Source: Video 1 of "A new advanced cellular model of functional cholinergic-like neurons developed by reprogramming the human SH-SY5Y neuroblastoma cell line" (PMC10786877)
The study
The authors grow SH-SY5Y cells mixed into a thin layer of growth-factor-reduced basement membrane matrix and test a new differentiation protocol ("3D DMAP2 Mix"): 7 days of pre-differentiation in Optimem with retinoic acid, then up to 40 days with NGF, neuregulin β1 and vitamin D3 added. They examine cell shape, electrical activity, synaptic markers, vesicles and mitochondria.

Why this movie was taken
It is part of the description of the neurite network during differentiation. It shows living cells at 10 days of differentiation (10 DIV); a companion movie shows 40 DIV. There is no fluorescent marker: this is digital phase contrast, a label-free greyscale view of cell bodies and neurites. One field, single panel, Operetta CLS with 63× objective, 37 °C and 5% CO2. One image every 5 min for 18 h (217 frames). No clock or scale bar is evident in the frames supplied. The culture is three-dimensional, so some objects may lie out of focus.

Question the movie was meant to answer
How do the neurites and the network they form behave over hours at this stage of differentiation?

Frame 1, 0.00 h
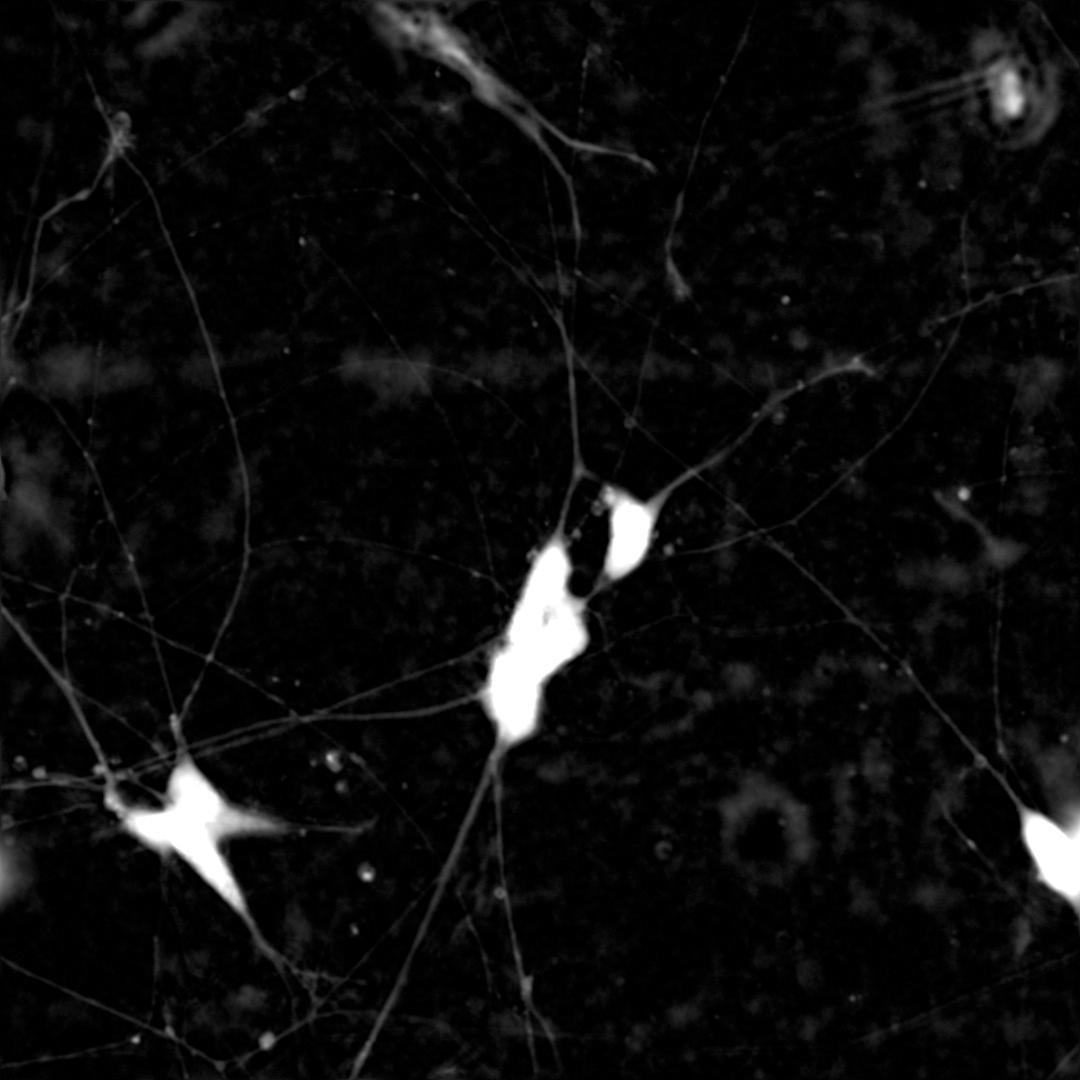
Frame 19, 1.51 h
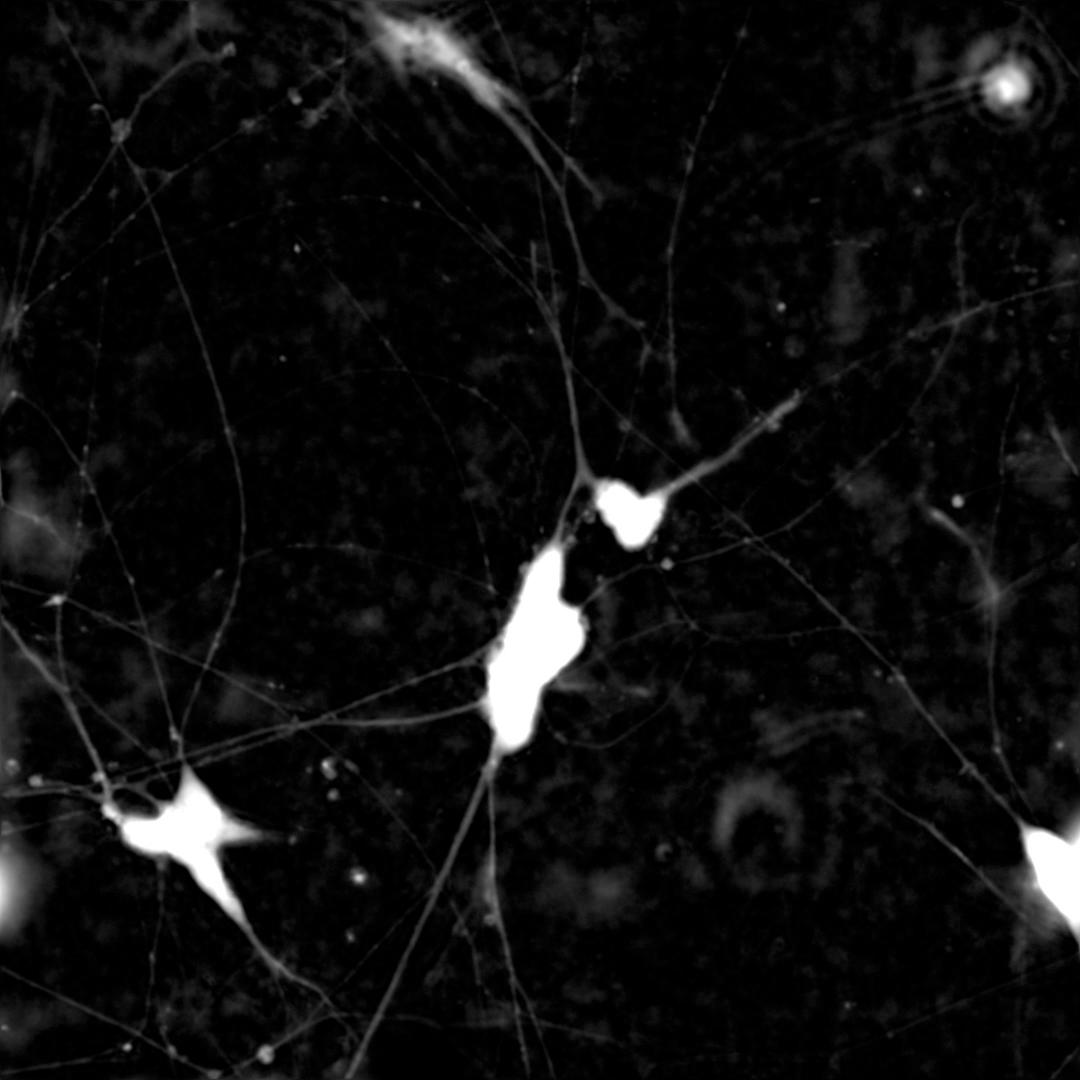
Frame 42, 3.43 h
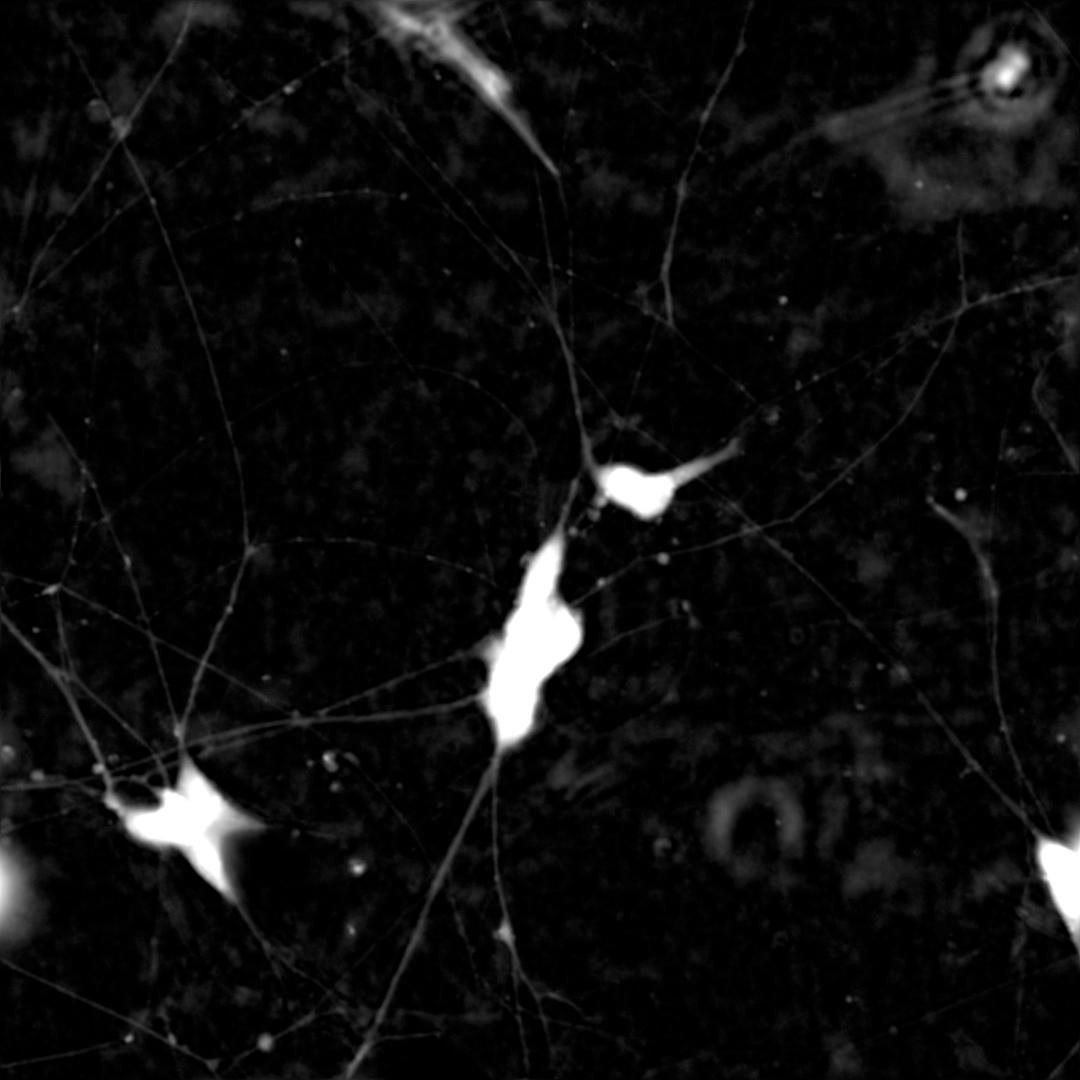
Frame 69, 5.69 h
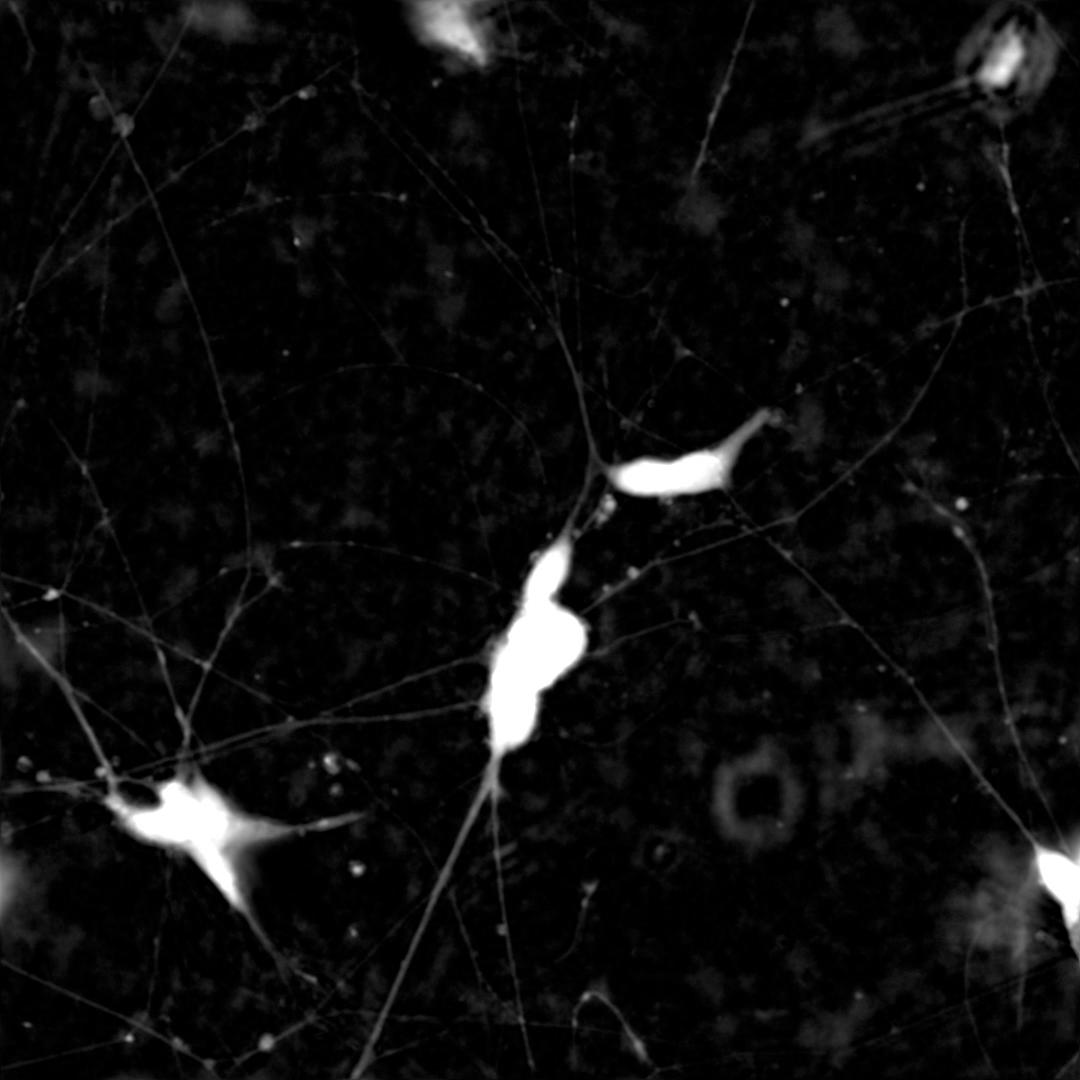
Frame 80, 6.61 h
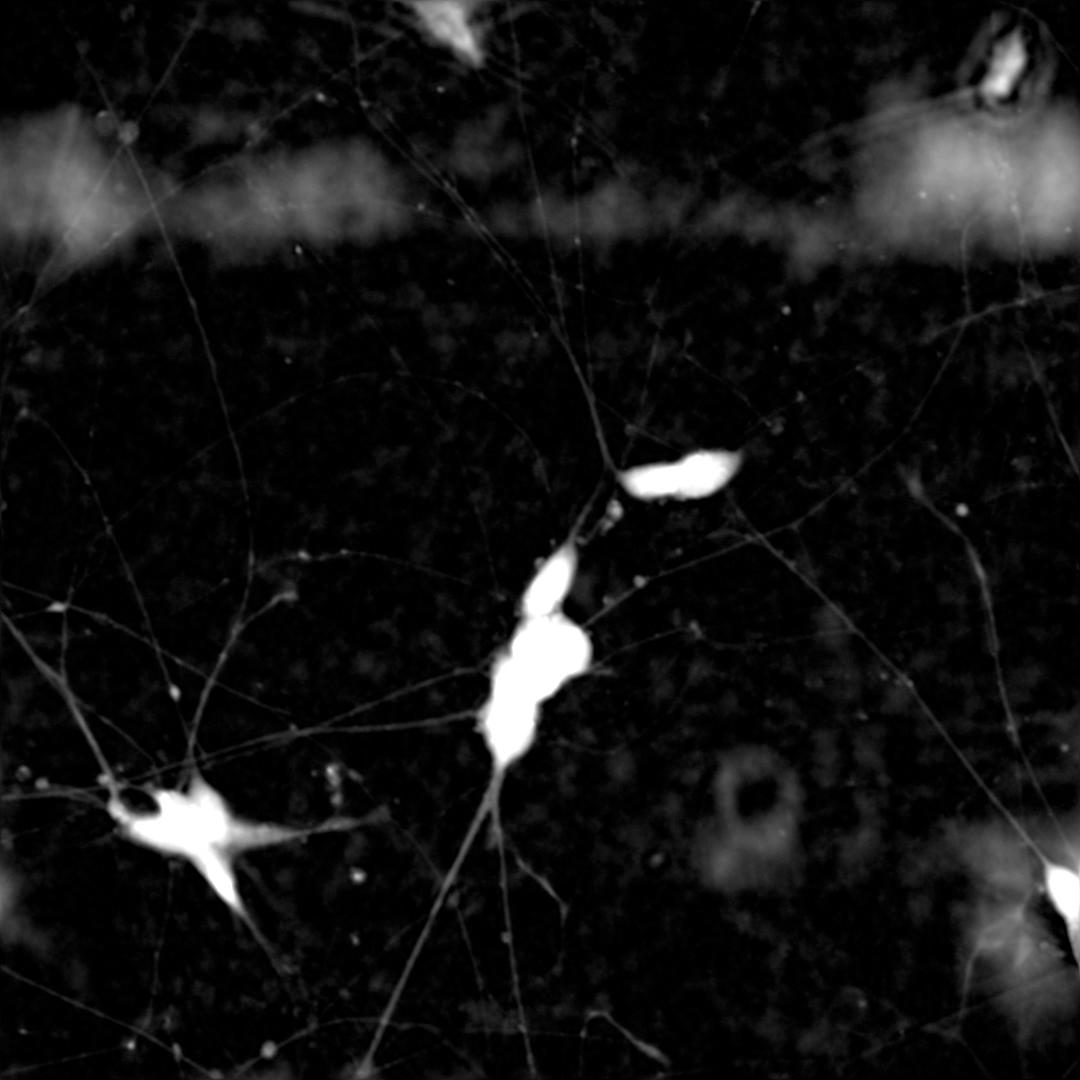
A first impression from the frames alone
After a probable division, one daughter regrows a neurite along the course its mother had absorbed. Frames: at 0 h the lone cell holds a thick process pointing away from the group. It shortens, re-extends, and is absorbed by about 6.6 h. The outer half rounds and splits by 7.7 h. By about 9.5 h the new lateral neurite lies on nearly the same course and reaches about as far as the mother's process did at 0 h, and a body then enters it. The second daughter grows in a quite different direction. Established knowledge: in other adherent cells, retraction fibres and matrix marks left at mitotic rounding can guide daughter respreading. Inference: one daughter may inherit the mother's neurite route, so division need not erase network geometry. The simpler reading is that a fine neurite already on this course served both generations as a track.

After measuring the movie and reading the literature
New cell's neurite follows its parent's old route
In one case, a nerve-like cell pulled in its long process, rounded up and appeared to divide, and one of the two new cells then grew a process along much of the same route, near a very fine thread that was already there.

What cannot be tested here comes first: there is no DNA or membrane label, no ablation and only one resolved division. The cause of the overlap therefore stays open.

At the start a cell above the central group holds a long process pointing up and to the right. It shortens, re-extends partway at about 5.3-6.5 h, and is absorbed by about 6.7 h. At reduced gain the saturated 'pair' is two cells. The inner one stays. The outer one is a sphere from about 6.8 to 7.5 h, then becomes two equal smaller spheres with blebs at their poles, which respread. This looks like mitosis. At 0 h the two cells overlap, so ownership of the process is direct only just before rounding.

After registration on particles, one of the two daughters sends a neurite at 28-32 degrees against the mother's 34, a mean of 4.9 px from her course at frames 1-3 but 7.2 and 10.1 px from her later courses. It reaches about as far by 9.3-9.5 h. The sister's neurite is about 100 px away. So the observation stands for 1 of 2 daughters in 1 division. It is not a copy: near the cell body the courses are 14-17 px apart and join only further out.

A fine line was already visible beside the mother's process and just past her tip at frames 1-12, and a line remained on the distal route after she withdrew. The daughter's first protrusion pointed elsewhere and then turned onto the old route. I favour capture by an existing thread, at 0.6. Several measurements go against it. During rounding the line is near the noise (p 0.0575); at 218-255 px it is not detected after frame 22; near the cell its position changes between windows; and the thread could be the mother's own. A retraction fibre or chance is not excluded. Internal memory is unlikely.

Videos 2 and 3 give no division to test. The paper cites this movie only for neurites being more dynamic at 10 DIV and says its conditions favour differentiation over proliferation; Fig. 2 and S2 do not show the event, and Figs 1 and 3-6 were not opened. Respreading along retraction fibres into the mother's footprint is established in flat cells, while human neuroepithelial cells regrow their process often at a different place. This is one clear example of a known kind, and it needs a count over many labelled divisions.

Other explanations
1. Retraction fibre or matrix mark left by the mother (0.2). For: documented in flat cells; a line remains on the distal route after retraction and is not seen throughout its length. Against: a separate line existed before retraction; the daughter does not retrace the proximal part.
2. Chance or geometry: the inner cell blocks one side (0.17). For: one event; the sister grew elsewhere; roughly 7% that one of two random directions falls within 6 deg (own estimate, not simulated). Against: distal overlap and the turn at frames 105-108.
3. Internal memory of position (0.03). Against: first protrusion off course, proximal mismatch, sister unlike.
4. No division, only overlapping cells separating (0.05, cuts across the others). Against: sphere for about 45 min, then two equal smaller spheres with polar blebs.
5. Drift or display artefact: residual registration error (up to 7 px) is as large as the mean 4.9 px separation, so finer agreement is not claimed; it cannot explain the shared course as against the sister's 100 px.

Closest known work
Nearest: PMC7614879 (opened at passages): daughters respread along retraction fibres into the mother's footprint. Same: daughter reoccupies mother's ground. Differs: flat MCF10A epithelial cells. Left as new: a single neurite-bearing SH-SY5Y example with a thread visible before retraction.
PMC5290330 (opened at passages): human neuroepithelial cells retract the basal process, divide, and both daughters regrow one, often at a position distinct from the original. Same sequence; differs in position outcome and cell type.
PMC7619237 (opened at passages): protrusive cells may keep protrusions through division; here the cell rounds fully.
PMC4931277 (search listing only): shape memory biases daughter fate; not neurite route.
Lead from memory, not found, untested: Solomon's work on related neurite shapes in sister neuroblastoma cells.

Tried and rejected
Patch and whole-field phase correlation for drift disagreed by up to about 20 px, so particles were used. A first kymograph missed the thread by eye; averaged profiles found it in part. The residual trace wandered at x=860-900, so its 17 px maximum is a tracing error. A track for the sister's upward neurite was tested: 9-10 against about 5 grey levels at frames 84-100, confounded by crossing fibres, undecided. Automatic tip tracking is noisy. The earlier claim that the proximal mismatch itself proves capture by the thread was dropped: the proximal line moves between windows.

